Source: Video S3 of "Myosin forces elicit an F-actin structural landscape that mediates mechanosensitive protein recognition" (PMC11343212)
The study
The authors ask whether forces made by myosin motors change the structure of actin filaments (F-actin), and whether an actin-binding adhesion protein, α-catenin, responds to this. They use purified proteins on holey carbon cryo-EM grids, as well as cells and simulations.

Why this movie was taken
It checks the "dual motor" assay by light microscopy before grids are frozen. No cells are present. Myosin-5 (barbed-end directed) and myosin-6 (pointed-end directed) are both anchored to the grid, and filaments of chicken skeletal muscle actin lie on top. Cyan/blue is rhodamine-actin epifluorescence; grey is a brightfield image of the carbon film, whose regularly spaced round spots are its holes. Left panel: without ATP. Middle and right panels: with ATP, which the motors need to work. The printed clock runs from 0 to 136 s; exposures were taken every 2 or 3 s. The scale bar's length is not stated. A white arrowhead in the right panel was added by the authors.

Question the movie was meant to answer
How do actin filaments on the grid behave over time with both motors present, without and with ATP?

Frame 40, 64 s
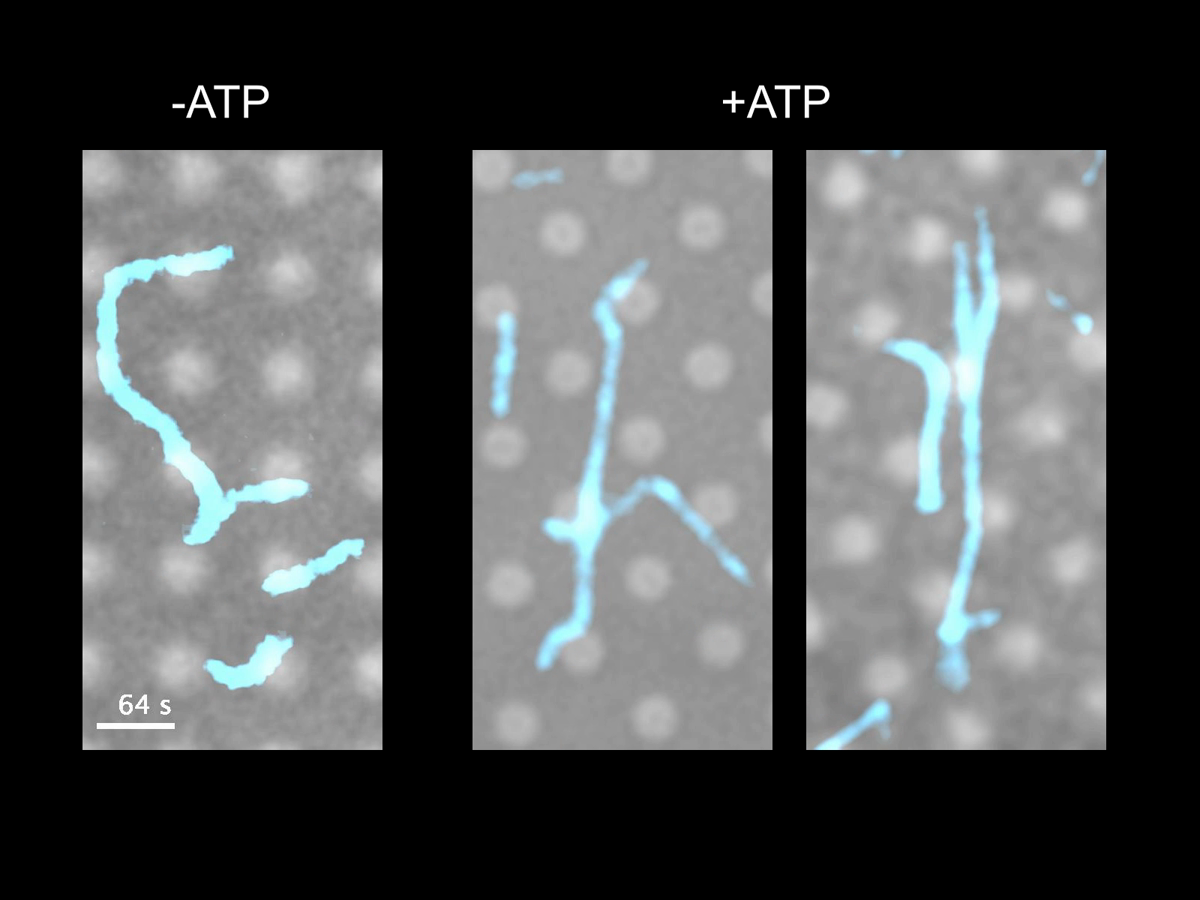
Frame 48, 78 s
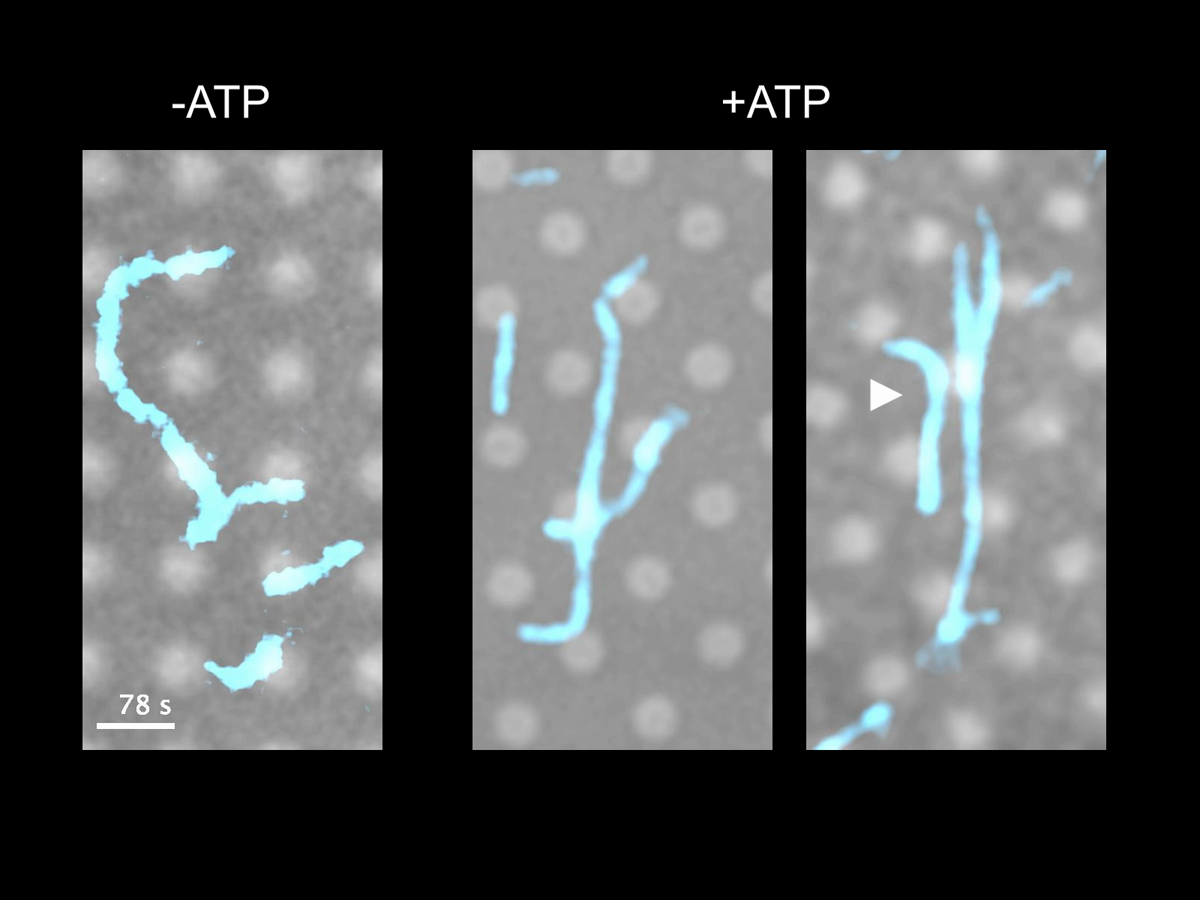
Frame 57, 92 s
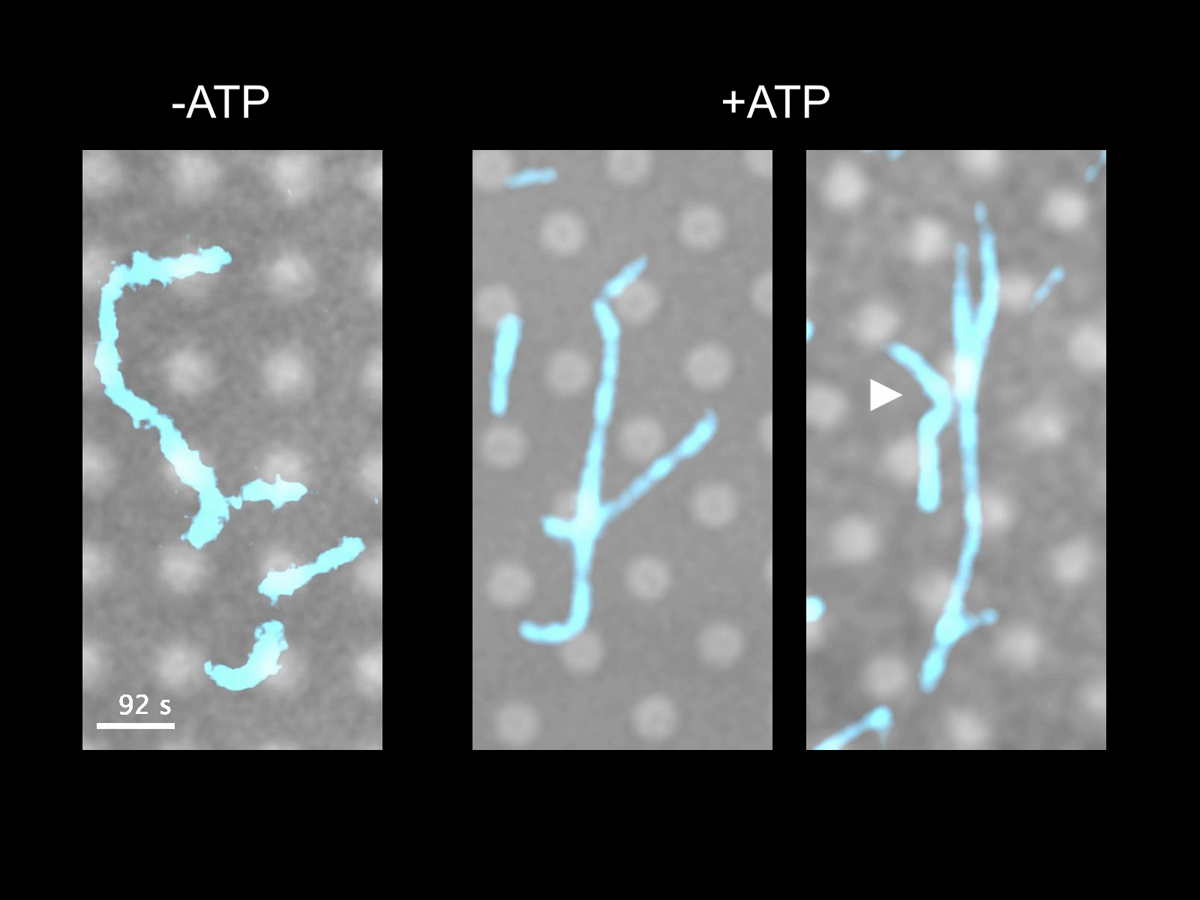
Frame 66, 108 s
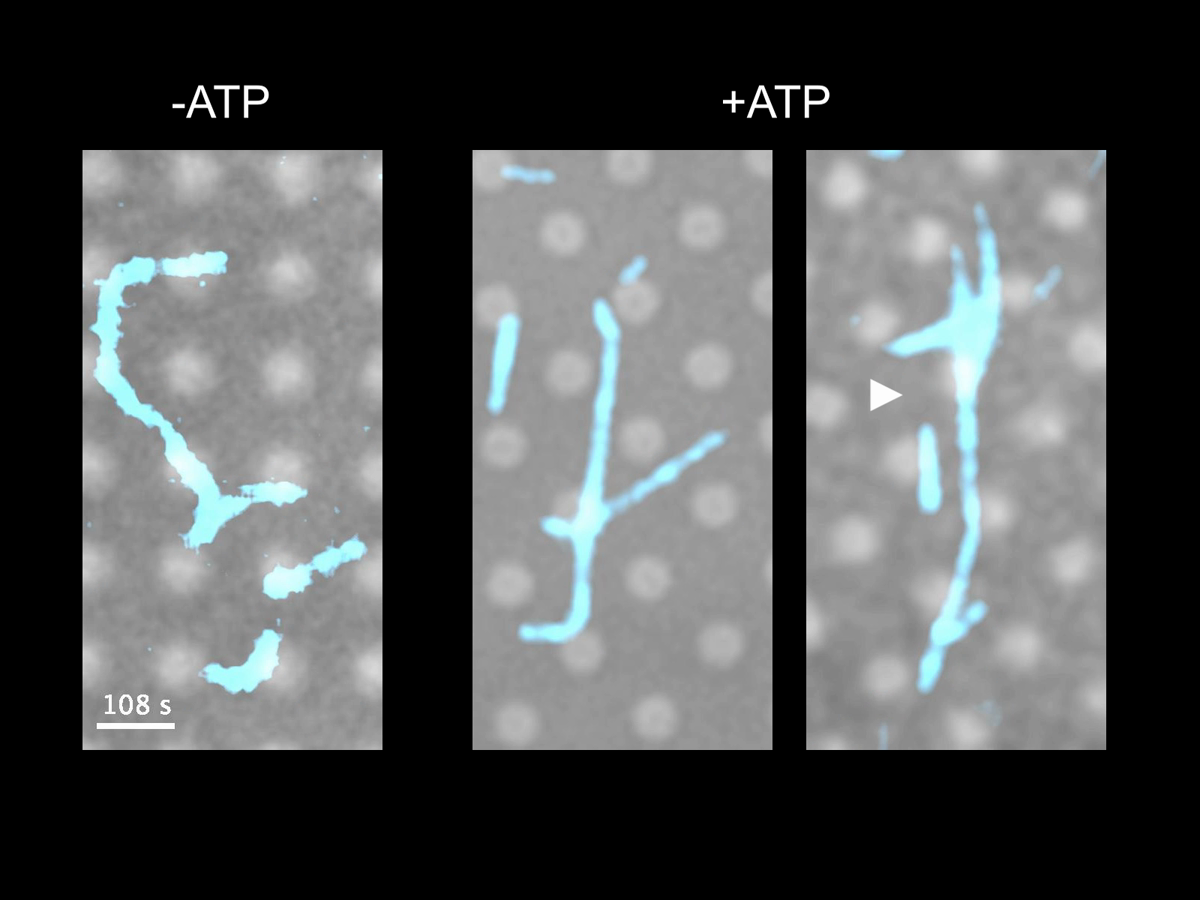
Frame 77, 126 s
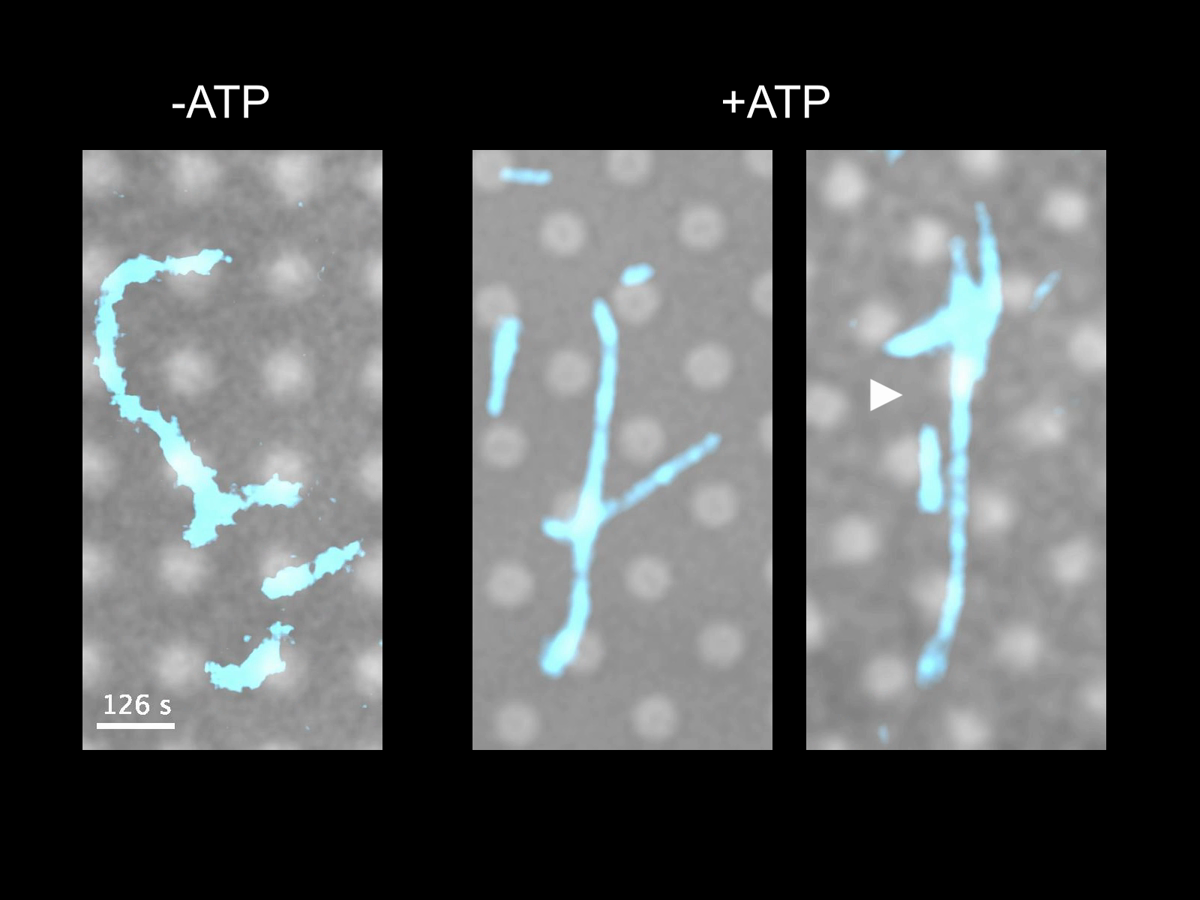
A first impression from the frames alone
Slip, return to the same place, buckle, then delayed rupture. After more than a minute of stillness the lower end swings away from its neighbour at 82-84 s. It is back in its original position by 86 s, when a sharp elbow first appears above it. The bundle stays intact but kinked until 94 s and is broken at 96 s. The order suggests that a change in grip loads the bundle and that failure then waits several seconds. Return to the same place suggests a fixed local binding site, such as a motor cluster, and the delay suggests progressive failure of filaments or slow motor loading. This is one event and photodamage could contribute to the delay.

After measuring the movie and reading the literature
Actin bundle swings, kinks, then breaks
One actin bundle held by motor proteins swung its lower end aside and back, kinked for about ten seconds and then broke at the lower corner of the kink, but whether the swing caused the kink or the break cannot be told from this single event.

What cannot be tested comes first: this is one event, sampled every 2 s, with no picture of the motors. Whether the swing caused the kink, or the kink the break, is not decided by these files.

The sequence itself is real. After resting from about 16 to 80 s, the lower end of the marked actin bundle swung aside by 11 and then 21 pixels at 82 and 84 s, against a usual jitter of 1.4 pixels, and was back at 86 s. At that exposure a sideways elbow first appears higher up. It lasts until 94 s, and the bundle is broken at 96 s. Repeated frames do not create this order.

Between swinging tail and elbow lies a stretch near y=440 that moved sideways by no more than about 2 pixels. The tail pivoted about it, and could have straightened back without any special docking site. This speaks against a simple slip that pushes the bundle upward, but does not exclude it. My length measurement scatters by up to 6-8 pixels at single times, whereas the bow seen needs less than 2 pixels of extra length by simple geometry. Lengthwise sliding through the held stretch would be invisible.

The break has a position worth noting: the lower fragment's new end, at y about 425, matches the lower corner of the kink (y=428) better than the elbow (y=408). Afterwards the lower piece stayed and the upper one rotated. My preferred reading is a segment held at both ends, bent by a local sideways pull and failing beside its lower hold; the pull and the holder are inferred.

Counts limit this. Of four breaks followed in two movies, three had a bend held for roughly 10 to 95 s beforehand and one broke straight. Only one of four had a tail swing noted before it. The neighbouring bundle's tip moved often without severing. Three breaks near 96-102 s leave light damage open, and growing noise in the -ATP panel fits bleaching. No clear -ATP severing was seen by eye, but late notches there were not measured.

The paper marks this severing and reports breakage, without sequence or timing in the passages read. I opened Fig. 1 and Fig. S2, not Figs 2-5. Bending and kinking followed by breakage on surface myosin is already published, and deformation before breakage at about 1 uM ATP too; this assay used 1 uM ATP. It is a single, well-resolved case of a known process.

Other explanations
1. First reader's version, a change of grip at the lower end loads the kink (about 25%). FOR: order, and the elbow appears in the same 2 s step as the return, after over a minute of rest. AGAINST: the stretch between tail and elbow stays in line and the tip returns to the same height. NOT EXCLUDED: a bow of about 8 px over about 80 px needs only about 1.6 px of extra length (inference, simple geometry), below the error of the length test, and sliding along the bundle's own axis at the pivot cannot be seen in a uniformly labelled bundle. The test that would decide, faster imaging with speckles or labelled motors, cannot be run on these files.
2. Chance order of independent motor events (about 25%). With one event no rate can be tested. The neighbour's bottom tip made repeated 10-40 px excursions without a break of that bundle being seen, and 3 of 4 breaks had no tail swing noted.
3. Photodamage as a contributor to the delay (perhaps 30-40%, can coexist with any of the above). FOR: repeated illumination; both S3 +ATP breaks fall at 96-102 s and an S4 break at about 96 s. Frame-to-frame noise in the -ATP panel nearly doubles (1.3 to 2.55), as bleaching with rescaling would give. AGAINST: no clear severing in -ATP by eye, and oxygen scavengers were used. Weak: exposure per panel is unknown, and late ragged notches in the -ATP bundles were not measured.
4. Artefact (under 3%): repeats do not make the order, the underlay is a static picture, and the pieces stay apart for the last 40 s.
5. Fixed binding site as the meaning of the return: untested. Elastic straightening about the held stretch would give the same return.

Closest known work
Nearest: PMC4995457 (opened, passages). Actin on surface myosin II fragments: the leading tip slows, usually where there is a bend, a kink forms, and the filament breaks; faster at low ATP. Same: bend, kink, break. Differs: gliding filaments and another myosin. Left as new: only a single case, in a mixed myosin-5/6 assay, with a tail swing beforehand and a break at the corner beside the held stretch.
PMC3545444 (opened, passages): deformation before actin breakage with fragmentation at 0.3-1 uM ATP; motors are mobile myosin filaments on a membrane.
PMC9719553 (opened, passages): pinning and curvature raise the breaking rate of microtubules on kinesin; different filament.
PMC13233326 (opened, passages): published version of the source.
PMC10111394 (opened, passages): review citing Murrell and Gardel 2012 on buckling and severing; that paper, PMC3529094, could not be opened, so I make no claim about its content.

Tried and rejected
Repeated frames as the source of the rest or the delay: rejected. Drift: not directly testable with a static underlay, though the mid-segment stays in place. Large end shortening as the cause of the kink: rejected only above about 6-8 px; smaller shortening stays open. Thinning as a precursor: undecided. Lower-bundle area above a high threshold fell from 1099 px at 76 s to 940 at 80 s, before the swing, but a lower-threshold area did not (1375 to 1384); the display is saturated. Corner-side breakage as a rule: not claimed; the S4 barbed-end remnant blurs and moves. A check also gave about 30 px jumps of the marked upper tip at several times and 25 px of the lower tip at 136 s; a check shows the upper tip within about 8 px over 16-94 s, so I think these are box failures, but did not check them by eye. The same call gives one 8.6 px deviation of the middle panel's lower tip at 88 s.

